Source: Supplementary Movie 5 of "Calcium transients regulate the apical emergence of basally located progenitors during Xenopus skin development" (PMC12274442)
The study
The authors use the developing skin of Xenopus laevis embryos to ask what intracellular calcium does when progenitor cells from the deep layer, such as multiciliated cells (MCCs), join the surface epithelium.

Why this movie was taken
To compare living MCCs in control embryos and embryos treated with 2APB, a drug that blocks IP3 receptors and other membrane calcium channels. In the related experiments treatment began at stage 15. There are two panels side by side, apparently one per condition; the visible labels do not say which is which, and control on the left with 2APB on the right is only presumed. Green is labelled mem-GFP (cell membranes). Magenta is labelled atub:UtrGFP, an F-actin reporter driven by an MCC-specific promoter, so it marks MCCs; both labels name GFP, so the colours are probably assigned in processing. The printed clock runs from 0 to 1020 s over 35 frames, about 30 s apart. No scale is stated.

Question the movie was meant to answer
How do the position, shape and actin signal of MCCs relative to the surface cells change over time, and do the two conditions differ?

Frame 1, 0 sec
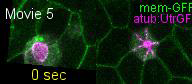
The frog embryo's skin is a two-layered epithelium. Multiciliated cells (MCCs) arise in the deep layer, climb between the surface cells, insert where several of those cells meet, then widen a new apical face that will carry cilia. In earlier work on this tissue, inserting MCCs probed the overlying junctions with actin-rich protrusions, and their own actin network helped push the apical face open. Here mem-GFP outlines the surface cells and utrophin reports F-actin in MCCs only. The experiment asks whether blocking IP3 receptors and other calcium channels with 2APB disturbs this emergence, probably by altering how actin is organised.

The two MCCs start in different states. The left one, presumably control, seems to have already opened an apical domain: F-actin fills an oval with a granular meshwork and a stronger rim, while the fainter surrounding halo is probably its wider cell body beneath its neighbours. The dense mem-GFP patch beside it could be folded or internalised membrane. The right one, presumably 2APB-treated, concentrates F-actin in a small core near converging surface junctions, with several arms radiating beneath the neighbours. It is probably still probing, or has barely opened. One cell per condition, possibly at different stages, cannot yet establish a drug effect.

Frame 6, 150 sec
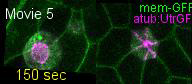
Neither MCC changes its overall apical footprint in these two and a half minutes, although the actin within each keeps rearranging. The left cell's domain stays about the same size, but from about 60 s its interior F-actin looks patchier and weaker, with stronger signal kept along parts of the rim. Local actin turnover could produce this, as could a small focal shift. The dense mem-GFP patch beside it shrinks from a two-lobed mass to a compact spot, perhaps as membrane is redistributed or moves out of the plane. The rounder halo partly reflects the imaged field shifting to include more of the cell body.

The right cell holds its star shape. Its arms persist but change in length and brightness; one becomes thicker, while the core looks somewhat smaller. Several arms run along or toward surface junctions, supporting probing of neighbour contacts rather than opening of an apical face. So actin is still dynamic there, and any drug effect would not be a complete freeze of protrusions.

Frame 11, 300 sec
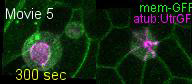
The presumed control MCC is now widening its apical domain. Its F-actin-filled face gains about a fifth in area since 150 s, mostly between 180 and 270 s, and its outline becomes rounder. A pale rim where mem-GFP and utrophin overlap becomes clearer along its flanks, probably the boundary with neighbouring surface cells. Interior actin does not brighten as the face broadens; it is patchiest at 270 s and more even by 300 s. A meshwork that remodels and spreads as it grows would look like this, and in MCCs generally actin polymerisation is thought to push the apical face outward [PMC11942550]. Nearby, a smaller round cell with faint utrophin signal becomes more distinct beneath the junctions. It may be a second MCC rising, though a deeper focal plane could also reveal it, since a surface junction beside it fades.

The presumed 2APB-treated MCC opens no comparable face. Its arm on the side nearest the control panel fades by 270–300 s, while others persist and the lower pair stays forked. Its protrusions therefore still turn over, without yet producing sustained expansion.

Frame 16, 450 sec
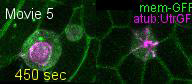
The presumed control MCC both reshapes and slightly enlarges its apical domain in this interval. The pointed end of the oval retracts and the face becomes rounder and wider, gaining perhaps a tenth in area, although the figure depends on where its soft margin is drawn. Its F-actin stays patchy inside, but by 420–450 s more of it lies in a continuous rim. Rounding fits outward push from the medial meshwork balanced against resistance from the neighbours, though force is not measured here. The surface junction that crossed the cell body to reach this face fades, while a utrophin-rich spot grows where that junction meets the body's edge. The MCC may be gripping the junction there, or focus may have moved slightly deeper. The dense mem-GFP patch keeps shrinking. The small neighbouring cell builds no strong apical actin, so its emergence remains unproven.

The presumed 2APB-treated MCC still has a compact core and opens no face. Thin processes reappear on its control-facing side, so the earlier fading was temporary, and one of its lower arms weakens. Protrusions are thus being remodelled without apical expansion.

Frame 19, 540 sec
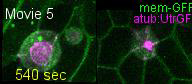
The presumed 2APB-treated MCC now gathers its F-actin into one compact patch. Its lower arms shorten by 480 s and are largely gone by 510 s, while the irregular core becomes a rounder, brighter spot. Fainter extensions remain along the surface junctions on either side, so the cell has lost mainly its short radial arms, not its junctional contacts. Probing protrusions may be retracting as actin builds at the insertion point, possibly before an apical face opens. A failed attempt or a small focal shift could look similar, and no hollow or widening face is visible yet.

The presumed control MCC keeps its apical area roughly constant, with a patchy meshwork and a less even rim. A second utrophin-rich spot appears at its body edge facing the small neighbour, where another junction meets it, while the earlier spot persists. This strengthens the idea of local actin anchorage at junctions. The dense mem-GFP patch has stopped shrinking, so its earlier decline was not steady clearance.

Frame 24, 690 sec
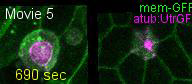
The presumed control MCC widens its apical domain only slightly, by about 5–10%, while consolidating the boundary of its face. The outline becomes rounder, and by 660–690 s a paler rim runs more continuously along its flank, around a still-changing F-actin meshwork. This fits a domain that grows slowly as it secures its border with neighbours, though tension is not measured. The two utrophin-rich spots where junctions meet the cell body fade by about 600–630 s, so if they were anchors they did not hold continuously; the nearby junction also dims, so a focal shift could explain part of this. Small mem-GFP puncta appear in the surrounding body, possibly vesicles or membrane folds. The small neighbour grows fainter, giving no support for its emergence.

The presumed 2APB-treated MCC keeps its compact actin core for another 150 s without opening a face, so the core's earlier rounding did not herald prompt emergence. Its extensions along the flanking junctions weaken, first on the side away from the control panel, while small actin-rich tips reappear below the core. Remodelling continues without expansion.

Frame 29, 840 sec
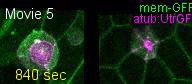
The presumed 2APB-treated MCC returns from a compact state to probing. Its actin core stays rounded until about 780 s, then becomes narrower and irregular by 810–840 s. The lower tips join into a small forked or looped structure, and the extensions along the flanking junctions strengthen again, first toward the control-facing side. Actin may be moving from the core back into protrusions, though new assembly would look the same. The earlier gathering now looks like one phase of a reversible change rather than a step toward opening, since still no face appears.

The presumed control MCC keeps its open face at nearly constant area; its outline turns squarer, then more rounded. From 720 s, a spot rich in both mem-GFP and utrophin builds at the face's margin, beside the former dense membrane patch. It could be a junctional corner or membrane fold gathering actin. The utrophin-rich spot at the body's edge, which had faded, returns at 720 s and is bright at 810 s, so that junctional contact may be remade repeatedly. Interior F-actin looks dimmer and patchier by 810–840 s, with a brighter centre, suggesting continued meshwork turnover with little net expansion.

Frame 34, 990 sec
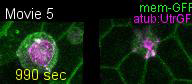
The presumed 2APB-treated MCC shifts F-actin out of its core and into selected protrusions. The two tips below the core brighten and draw together at their base, forming a short fork that straddles the surface junction there by 930–960 s, while the core itself dims. The extension along the junction facing away from the control panel also thickens, peaking at 870–900 s and persisting more weakly. By contrast, the upper, control-facing arm blurs into haze by about 900 s, and the extension along the control-facing junction weakens by 960–990 s. The cell is probably reinforcing some junctional contacts while withdrawing others, though a slight focal change could also dim the upper arms. A paler centre shows within the core at 870 s and at 930–960 s, ringed by brighter actin. It is too small to call an opening face, and a similar dark spot was briefly visible at 300 s.

The presumed control MCC resumes widening: its face gains about a tenth in area, mainly between 840 and 960 s, and its margin turns more angular. The earlier mem-GFP- and utrophin-rich spot persists, and similar overlap brightens at the opposite upper corner and along that flank from about 930 s. Actin may be reinforcing corners where neighbours meet. The interior meshwork turns patchy around 930 s, then refills, so turnover continues while the face expands.

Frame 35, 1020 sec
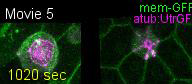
The presumed 2APB-treated MCC ends the movie still probing. Its two actin-rich lower tips still flank the surface junction below and stand slightly farther apart, with about the same brightness as 30 s before, so this contact is being held. A thin process is visible again on its upper, control-facing side, and the extension along the control-facing junction strengthens, which weakens my suggestion that the cell was withdrawing there. The core has a clearer dark centre inside a ring of actin. That could be the start of a very small opening, but a sharper final image could contribute, and no face has widened.

The presumed control MCC keeps its face at about the same area over these 30 s, with F-actin more clumped inside and the mem-GFP- and utrophin-rich spot still at its margin. The overlap along its opposite flank is weaker, so that reinforcement was not lasting.

Over 17 minutes, the control cell enlarged its open face by at least half, while the other remodelled its protrusions without opening one. That fits impaired emergence under 2APB, but the cells began at different stages, so one pair cannot prove it.

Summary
In the frog's two-layered skin, MCCs rise from the deep layer, probe the junctions between surface cells with F-actin protrusions [PMC9616887], then open an apical face that actin polymerisation is thought to push wider [PMC11942550]. The two MCCs shown appear to occupy different steps. The left cell, presumably control, already has a broad actin-filled domain at 0 s. It enlarges this domain by at least half by 1020 s (about 50–80%, depending on how the margin is drawn). Growth is uneven: little before 150 s, clear widening at about 180–270 s, slow gain to about 840 s, and another rise to about 960 s. Its body outline does not enlarge in step, and shrinks slightly after about 630 s while the domain still grows. I read this domain as an open face, but the movie has no depth view to confirm it.

The right cell, presumably 2APB-treated, begins as a compact core with radiating arms. It withdraws its lower arms by 510–540 s, leaving a bright rounded patch, then rebuilds forked tips by 750–840 s. From 930 s these two tips brighten beside the junction below as the core dims. At 1020 s the core has a dark centre inside a ring, but no clear open face.

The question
The movie answers partly. Both MCCs stay among the same neighbouring junctions, and both keep remodelling actin. The left cell widens a broad domain; the right cell passes from star (0, 300 s) to compact (540–720 s) and back to a branched form (840–1020 s), without widening a face. The cells therefore differ clearly, and the right cell's actin is not frozen. Whether the drug causes the difference is unresolved: there is one cell per panel, they differ from the first frame, and their focal depths may differ. Panel identity is also presumed. Another movie of this paper, which is labelled, does place control left and 2APB right, and sustained widening is expected of a control, but neither settles it. In that movie the 2APB-treated MCC has an open-looking face, so the drug need not always prevent opening. Other work with 2-APB from stage 19 found fragmented apical actin without a smaller apical area [PMC11942550], so the stage of treatment probably matters. If the panels were reversed, the probing cell would be the control and the widening one the treated cell, overturning the drug interpretation.

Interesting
First, the right MCC retracts and rebuilds its lower protrusions over roughly 450–840 s. Probing may be a repeated attempt at insertion; in earlier work, filopodia contacted and released junctions over several cycles before insertion [PMC9616887]. I am fairly confident of the shape change, but one round cannot show that it is periodic. Longer z-stacks with a calcium reporter in many cells could test whether calcium rises precede each switch.

Second, the left MCC's meshwork becomes patchy and evens out again while its face widens unevenly. Actin turnover may accompany, and perhaps permit, growth against the neighbours. Confidence in the widening is high; confidence in the turnover is moderate, because focus shifts could mimic thinning. Photobleaching the actin and laser-cutting the surrounding junctions would separate turnover from mechanical resistance.

Third, the dense mem-GFP patch beside the left domain shrinks by 450 s, and a spot rich in both reporters appears nearby from 720 s. Folded or vesicular membrane might be delivered to the margin and gather actin there, or the widening face may simply reach the remnant. Confidence is low; the two may be unrelated. Photoconverting the patch and co-imaging endosome and junction markers would trace it.

